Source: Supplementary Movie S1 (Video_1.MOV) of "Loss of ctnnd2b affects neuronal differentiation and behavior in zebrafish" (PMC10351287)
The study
The authors made CRISPR/Cas9 zebrafish lines with frameshift mutations in ctnnd2a and ctnnd2b, orthologues of human CTNND2 (delta-catenin), and examined forebrain neurons in embryos and swimming in larvae and adults.

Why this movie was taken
To follow forebrain cells over time in living, anaesthetised Tg(isl1:GFP) embryos, ctnnd2b+/+ and ctnnd2b+/-. GFP marks isl1-expressing cells and their axons; colour appears to show intensity (dark red low, white high). Light-sheet stacks from three angles were fused, deconvolved and rendered in 3D. Stacks were taken every 20 min for 16 h, about 32 to 48 h post fertilization. Two embryos are shown side by side, probably one per genotype; there are no labels, so which side is which is unsure (control left would follow the figure order). The lower-left inset in each half is probably an enlargement of the optic recess region, as in the matching figure. No clock or scale bar is visible. The view may change during the movie, and playback timing is not stated.

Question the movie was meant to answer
How does the isl1:GFP cell population of the optic recess region develop over time in each genotype, and where do its cells come from?

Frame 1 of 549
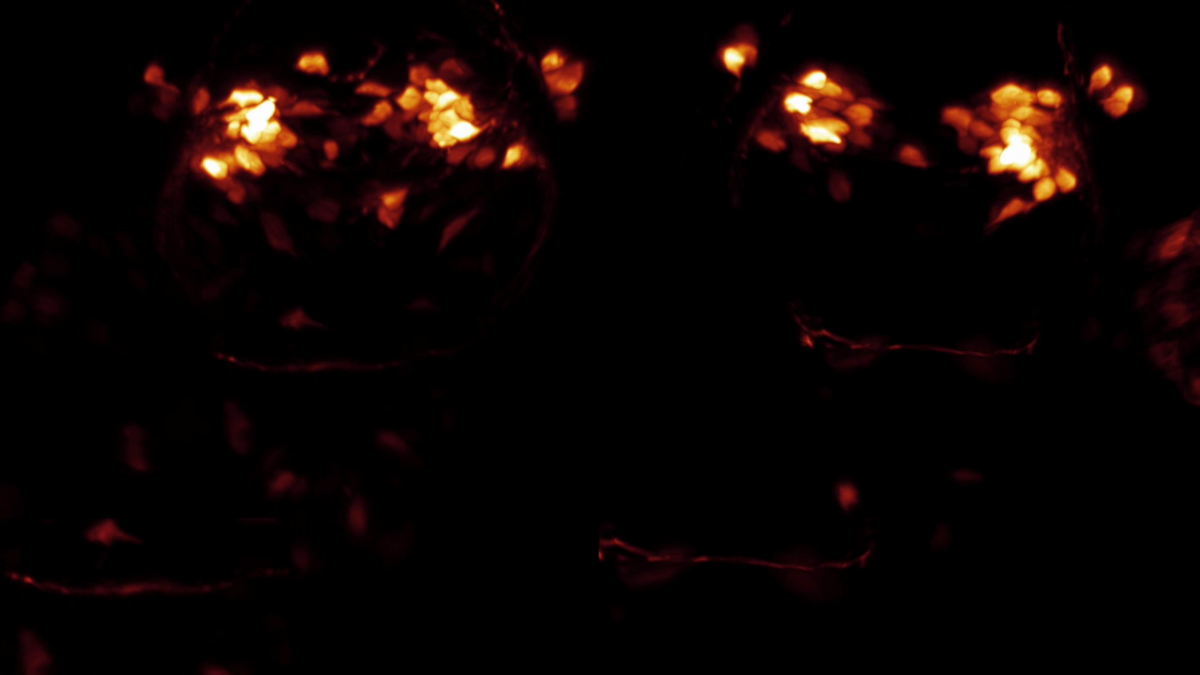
This is the zebrafish forebrain at about 32 hours, when newborn neurons are leaving the ventricular zone, differentiating and laying down the first axon tracts. Isl1 is a LIM-homeodomain factor usually switched on as neurons leave the cell cycle, so GFP marks young neurons and fills their axons; because GFP must accumulate, dim cells may be recent recruits, though weak promoter activity would look the same. Delta-catenin, encoded by ctnnd2, is known to bind cadherins at cell junctions and to tune Rho-family GTPases and the cytoskeleton, so losing one ctnnd2b copy could alter cell adhesion, movement or differentiation. The movie asks whether the optic recess population is built differently, and whether its cells migrate in or switch on isl1 in place.

In both embryos, isl1 neurons already form paired, tightly packed clusters on either side of the midline, probably telencephalic. Faint axons curve ventrally from their flanks, clearest in the left embryo, and a thin bundle already crosses the midline, probably an early commissure. The territory around that bundle is still sparsely populated: the left embryo has scattered dim, some elongated cells, and the right has very few. That difference cannot yet be assigned to genotype, since slight differences in stage or orientation could produce it.

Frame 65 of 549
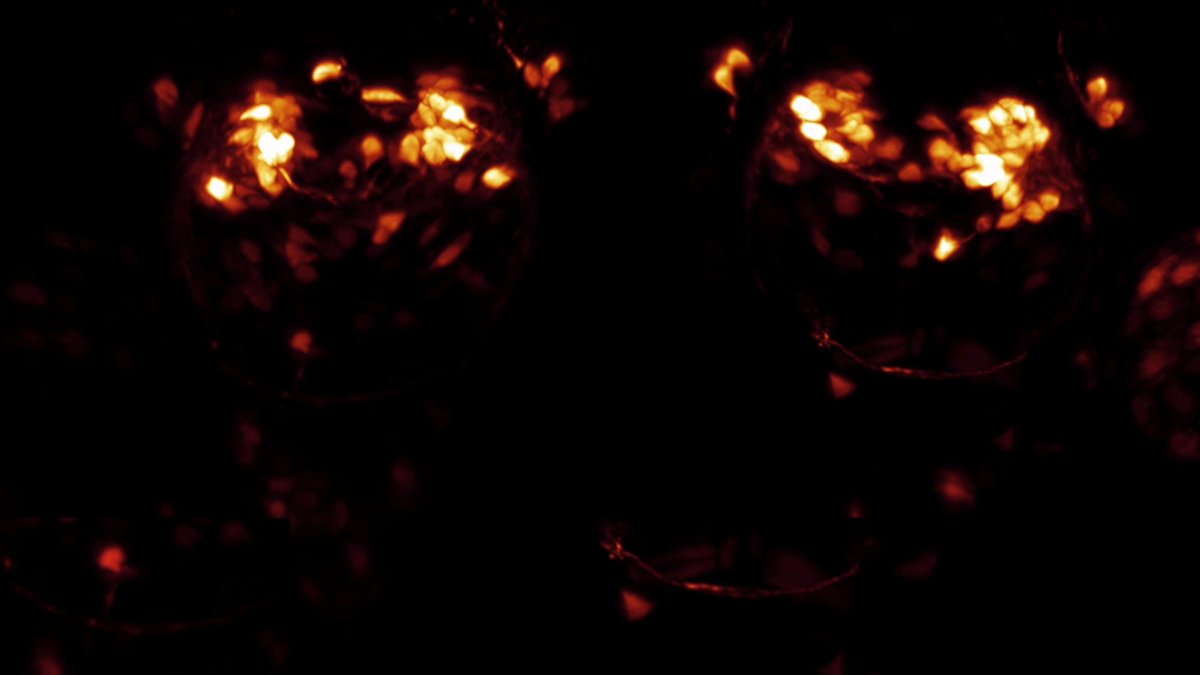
Isl1 neurons are now adding to the population in two ways, both clearest in the right embryo. One elongated cell at the ventral edge of a cluster pulls away ventromedially over a couple of cell lengths, then rounds up and brightens while a thin process still links it to the cluster. That process could be a trailing neurite or a forming axon, so this is probably short-range migration of a differentiating neuron. A second cell appears behind it early on, either from a division or because two overlapping cells separated.

Beside one end of the ventral commissure, another cell brightens gradually almost in place, which fits GFP accumulating after local isl1 activation. In the left embryo, the cell just above the commissure rounds up and sends a slender process toward the bundle, while the bundle itself grows dimmer.

In both embryos, fibres leave a cluster toward the midline, probably pioneering the anterior commissure; the ventral bundle would then be the postoptic commissure, with the optic recess region between. The right embryo's emptier territory is beginning to fill, but it has passed 10 image stacks to the left embryo's 6, so equal frames need not mean equal ages and part of this filling may be timing.

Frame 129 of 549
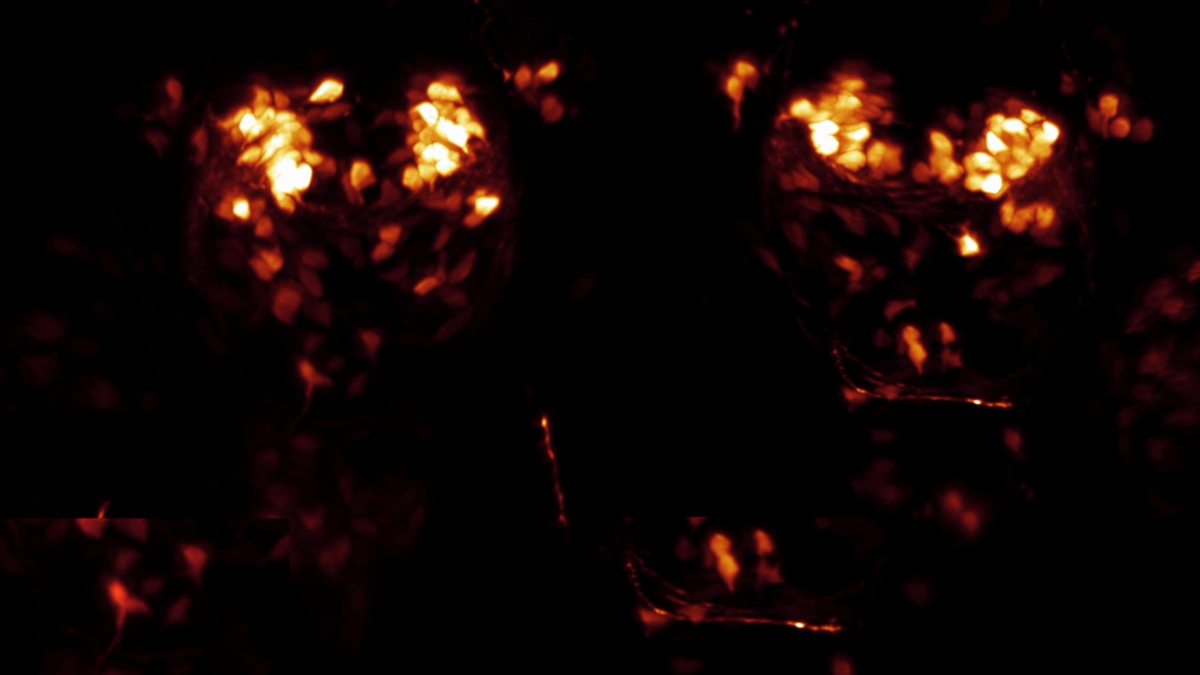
The optic recess region is now gaining neurons in both embryos, apparently by cells switching on isl1 in place. In the right embryo, two elongated cells just dorsal to the postoptic commissure, on either side of the midline, emerge from very dim profiles and brighten steadily, with no visible path from the clusters. In the left embryo, about three dim cells appear beside the commissural neuron, whose ventral process lengthens.

The right embryo's cell beside the commissure is putting out an axon: bright signal advances from it along the existing bundle and across the midline by roughly a cell length per stack, probably a follower growing along pioneer fibres. More strands also join the bundle. The left bundle keeps fading, and was already faint before that head abruptly shifts late in the interval. The shift is therefore not the main cause; falling GFP, greater depth or axon loss remain possible.

Migration continues dorsally. In the left embryo, an elongated cell near the dorsal midline moves laterally into one cluster and becomes compact. More fibres now span the right embryo's clusters, supporting a growing anterior commissure. The right embryo has again passed more stacks than the left, 10 to 7, so its filling is still confounded with timing.

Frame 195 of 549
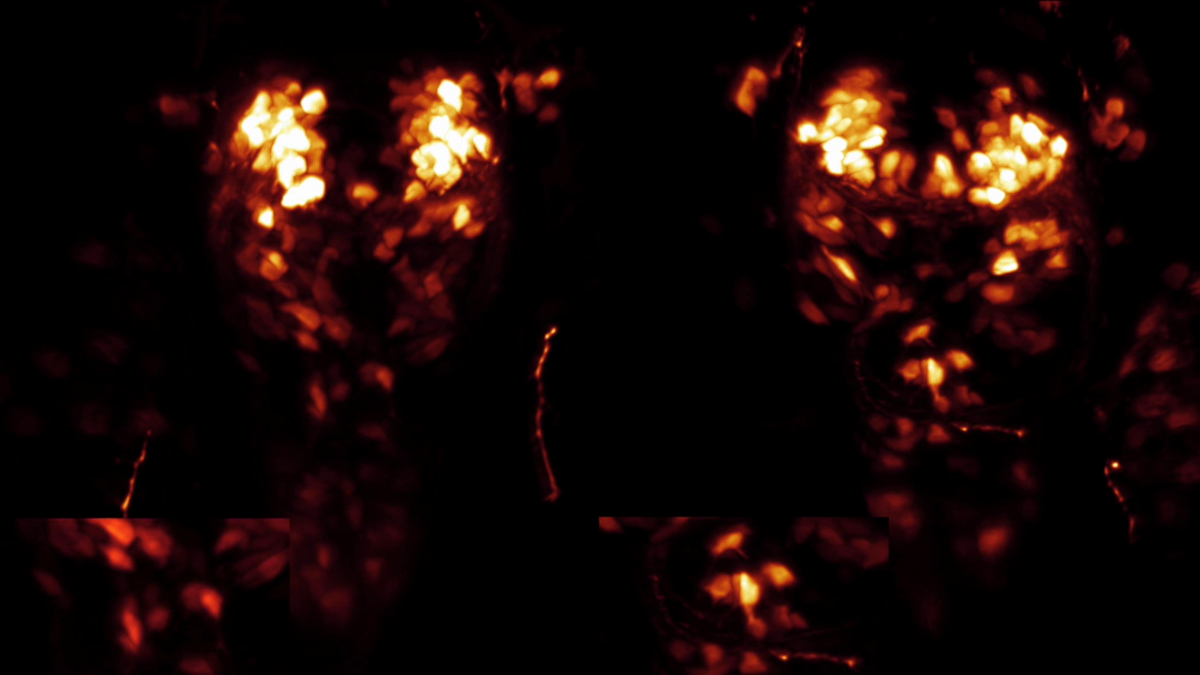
The optic recess region is now turning from a few founders into a small midline group, mostly by local recruitment. In the right embryo, the pair above the postoptic commissure brightens and is joined by dimmer neighbours that emerge beside it, and the group's GFP roughly doubles; a more dorsal cell passes from crescent to spiky to compact, probably remodelling protrusions as it settles. Rounded cells also appear along the commissure, and a spindle-shaped cell dorsolaterally brightens almost in place, again fitting fresh isl1 activation. The earlier ventromedial migrant rounds up, then shifts laterally and becomes wedge-shaped beside other neurons, settling ventral to the young anterior commissure fibres rather than joining the midline group.

The left embryo gains dim cells too, but they remain weaker. Its commissural neuron's process stays visible for most of the interval and shortens only near the end, while a neuron on the other side of the group extends a ventral process of its own, probably a second axon.

The right embryo's bright commissural axon stalls at its far end while its near part fades, so continued growth is unproven. Outside the brain, beaded axons extend, probably trigeminal sensory fibres exploring skin.

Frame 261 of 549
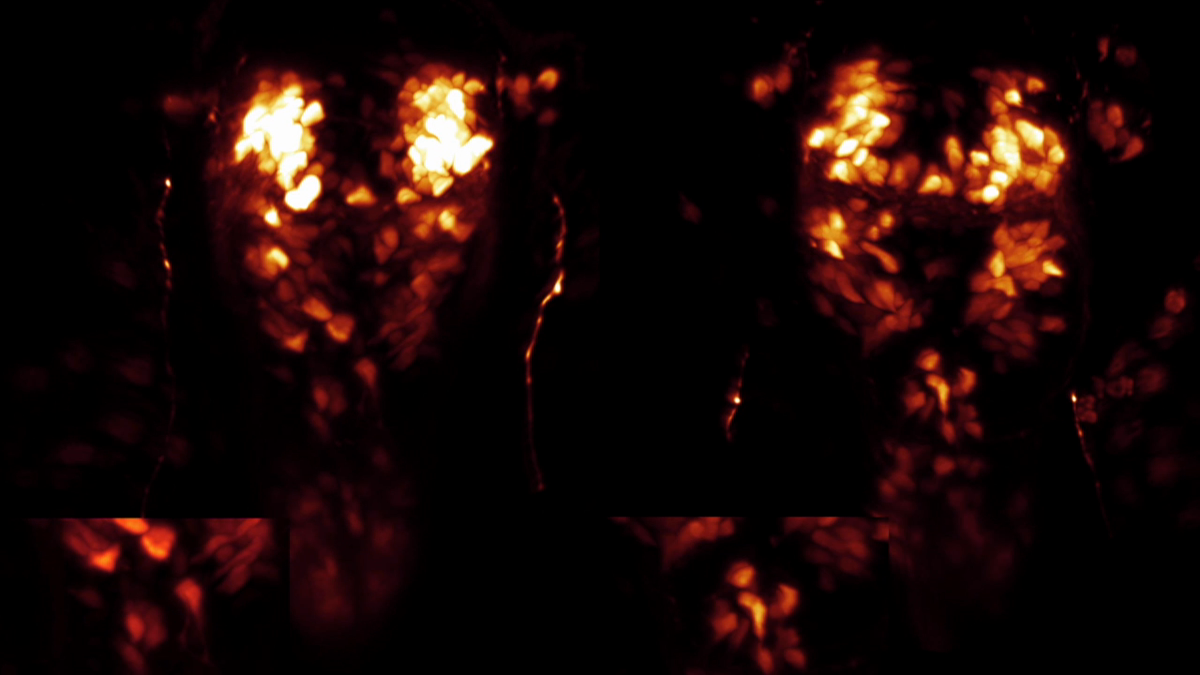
The optic recess group is now consolidating more than expanding. In the right embryo, its neurons stay in a compact midline cluster while the central cell draws out into a long, bent body tapering ventrally, perhaps as it polarizes and forms an axon. No cell is seen travelling in from the telencephalic clusters. In the left embryo, the optic recess neurons remain dimmer, but a wedge-shaped pair in the group extends two nearly parallel ventral processes over more than a cell length, probably growing axons. Two wedge-shaped cells dorsal to them brighten nearly in place, consistent with GFP accumulating.

More dorsally in the right embryo, the spindle-shaped neuron shortens and ends among its neighbours, while another, briefly stretched behind a fine process, becomes club-shaped. Flanking neurons now form denser groups, perhaps through adhesion, though continued recruitment would also pack them.

The right postoptic bundle fades along with its bright axon. Signal first shortens from the axon's far end, briefly reaches across again, then dims throughout, with no sudden change of view. Uneven GFP or increasing depth could explain that better than simple retraction. The left embryo's presumed trigeminal axons lengthen dorsally over many cell diameters, far outpacing soma movement.

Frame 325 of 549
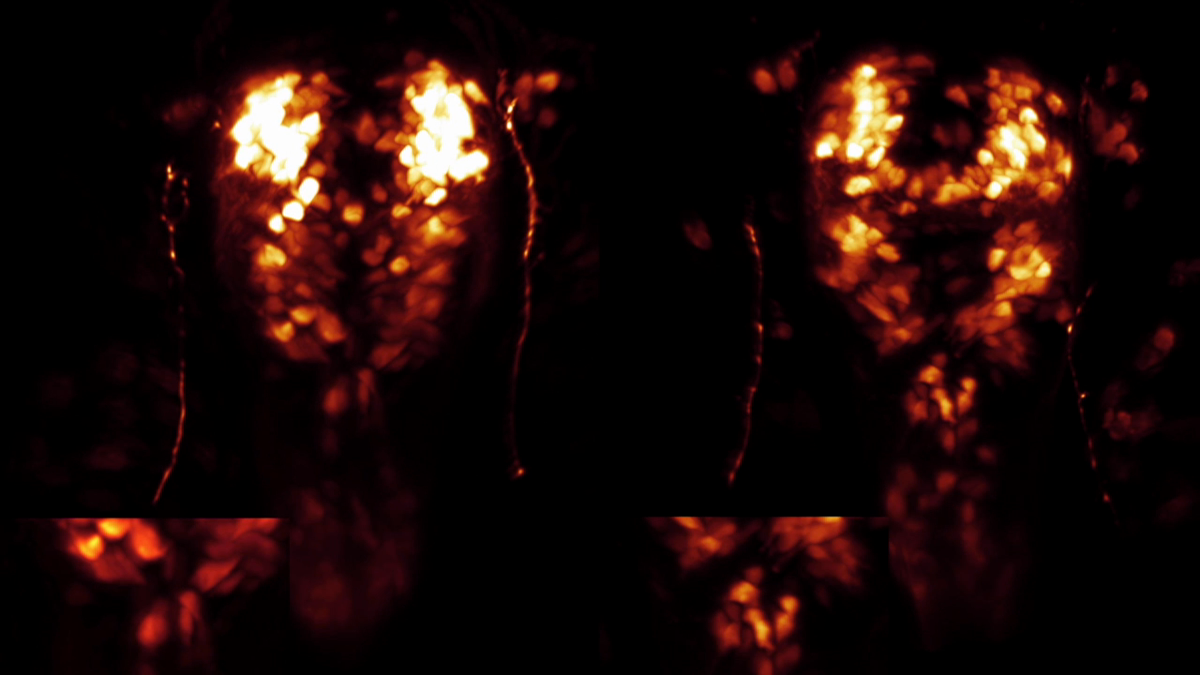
The right embryo's optic recess neurons are rearranging within their group while the region continues to fill. The long, bent central cell shortens, and several compact bodies now occupy its place; rounding up, division or separation of overlapping cells could explain this. A dimmer neighbour at the group's edge keeps a thin ventrolateral process for many stacks, so some of these neurons are probably polarizing even if the central cell is not. The group's GFP falls by about a quarter while its number of bodies stays similar, perhaps as isl1 expression declines, although greater depth would also dim it. Flanking neurons, many elongated toward the midline, now reach closer to the group, but a dark gap remains and no cell is seen crossing it; local recruitment is still favoured.

Dorsal to its presumed anterior commissure, neurons close the gaps between the clusters to make a nearly continuous bridge, probably through both recruitment and short movements. In the left embryo, a short chain of bright neurons extends from one cluster's ventral edge, and its optic recess group remains smaller. It has passed only 33 stacks to the right embryo's 51, so view and stage still prevent a genotype claim.

The presumed trigeminal axons lengthen dorsally, most strikingly beside the right embryo's head late in the interval, consistent with rapid skin innervation.

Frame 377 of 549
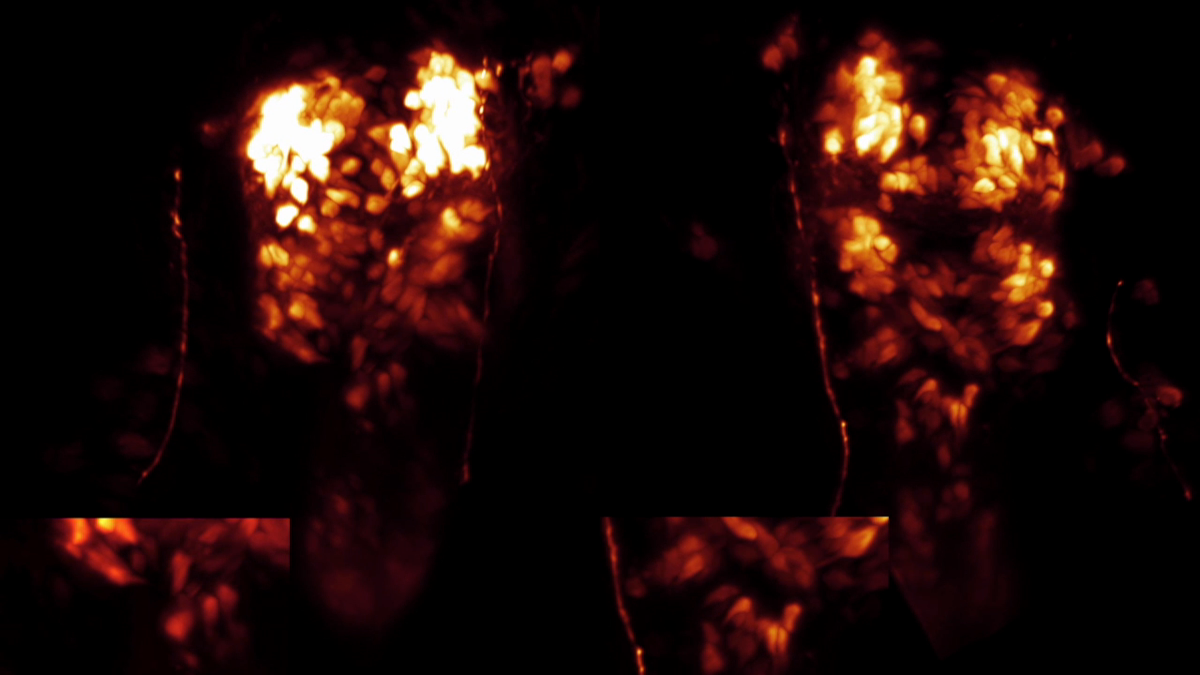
The left embryo's neurons are still filling the midline between the telencephalic clusters: several dim, compact cells beside the clusters' medial edges brighten gradually, with little movement before the view turns near the end, which again fits local GFP accumulation. Ventrally, flanking neurons lengthen toward the midline while dim cells appear between one flank and the optic recess group, making a broken chain. These could be cells newly expressing isl1 or neurons edging inward; no single cell can be followed across.

The right embryo's optic recess group remains compact, its neurons changing shape more than number and losing about another quarter of their GFP. That is consistent with settling and differentiation, with isl1 perhaps being turned down, though depth could contribute.

The turned view reveals dim neurons across the right embryo's supposed dark gap and a break in its dorsal bridge, so both were partly projection effects and the gap is weaker evidence against inward migration. Local recruitment remains plausible but not exclusive. The skin axons' sudden displacement in both embryos likewise reflects the turn, not growth.

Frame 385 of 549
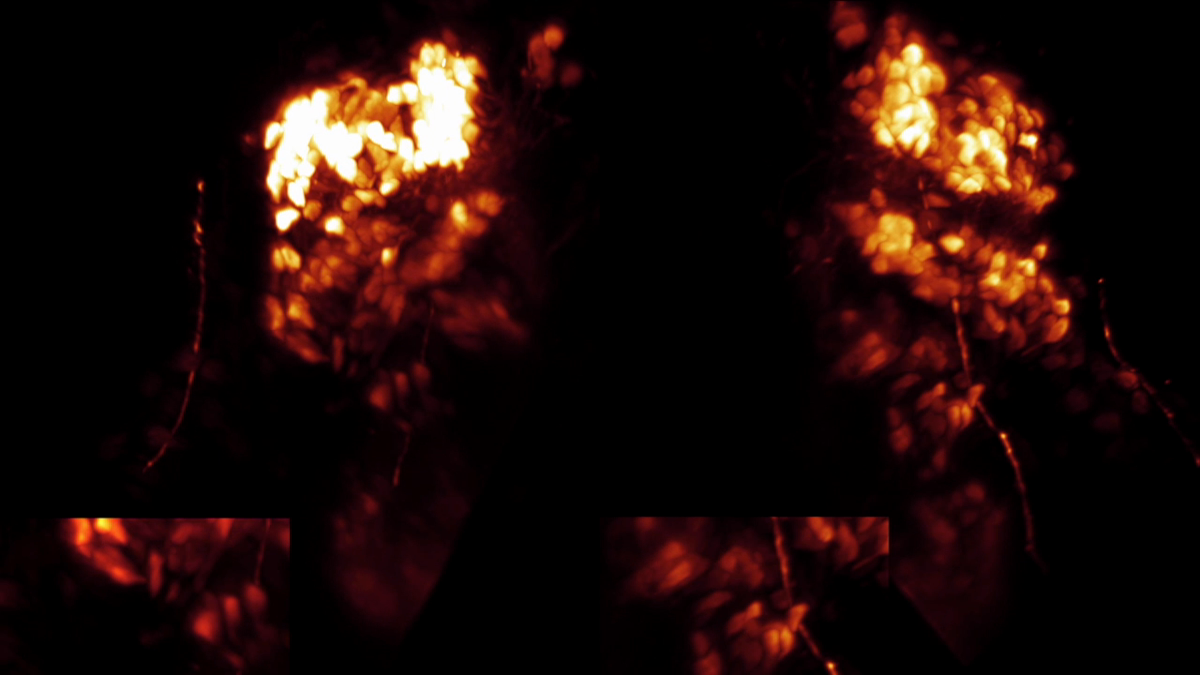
The neurons show no clear development here: individual cells keep their shapes, brightness and neighbours while both heads turn, so this is probably one time point seen from a changing angle. The turn instead reveals how the system is layered in depth. In both embryos, a long beaded axon sweeps over the flank and across the optic recess region much faster than the cell bodies beneath it, so it lies well apart from them, probably in the overlying skin. That supports a trigeminal sensory identity and means its apparent contact with optic recess neurons is overlap, not innervation or outgrowth.

In the right embryo, a band with few isl1 cells still separates the telencephalic clusters from the ventral flanking groups as the angle changes, so it is probably real tissue organization, perhaps space occupied by commissural fibres. The optic recess group also remains distinct, with dim cells between it and the flanks. The clusters' apparent merging is overlap, not migration.

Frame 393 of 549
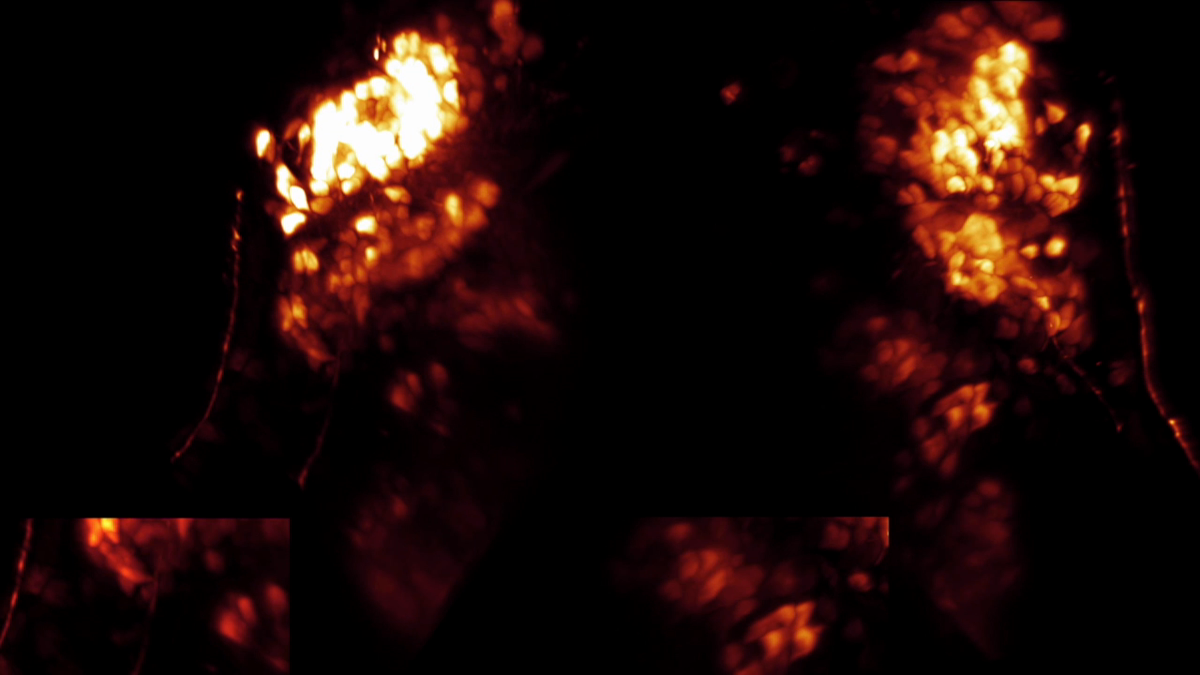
The neurons still show no clear development: they keep their shapes and brightness while the heads turn further, so this remains probably a single time point. The near-side view shows how the population is arranged in depth. In the right embryo, a few compact neurons beside the dorsal clusters separate from the main mass across a dark space, and a bright pair does the same in front of the ventral flank. In the left embryo, the chain at the cluster's ventral edge also stands apart. Some cells bridging the midline are therefore probably a thin superficial layer, not solid cluster expansion.

The optic recess neurons hold together as a small group of parallel, elongated cells, apart from the flanks in both embryos, which supports a distinct population without showing its origin.

The right embryo's long beaded axon now swings clear of the brain, passing a second axon that shifts much less. The two lie at different depths, and the long one's skin location is better supported.

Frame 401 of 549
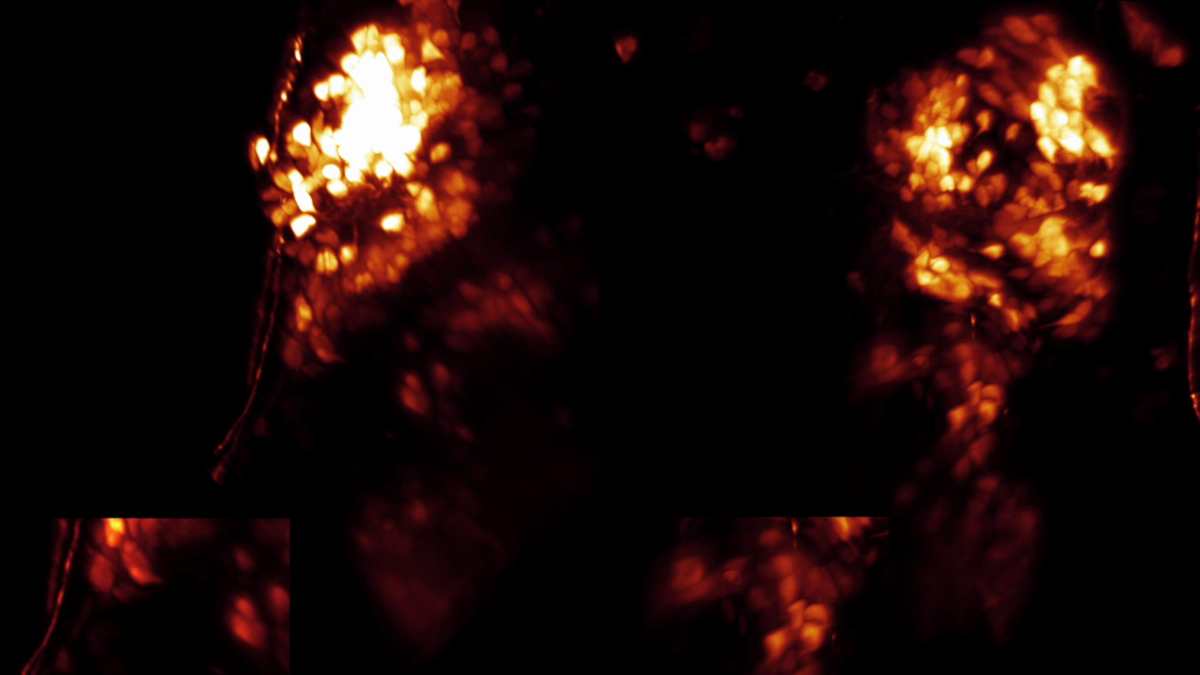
The neurons again show no clear development: they keep their shapes and brightness while the heads turn, so this is probably still one time point. In the right embryo, the telencephalic clusters now separate into a bilateral pair with only a few discrete, rounded neurons between them, which supports a sparse midline bridge rather than a fused mass. Ventrally, the flanking groups also separate into two halves, joined by a narrow line of elongated cells, and the cell-poor band dorsal to them persists.

The optic recess neurons keep their identity as a narrow group ventral to these halves. Dim cells now appear between the two, but they could be superimposed from different depths, so they show a possible route, not migration.

The right embryo's thinner axon slides from beside the optic recess group to over it and fades from view, so it too probably lies superficial to those neurons. The left embryo's two skin axons draw nearly parallel, through overlap rather than bundling.

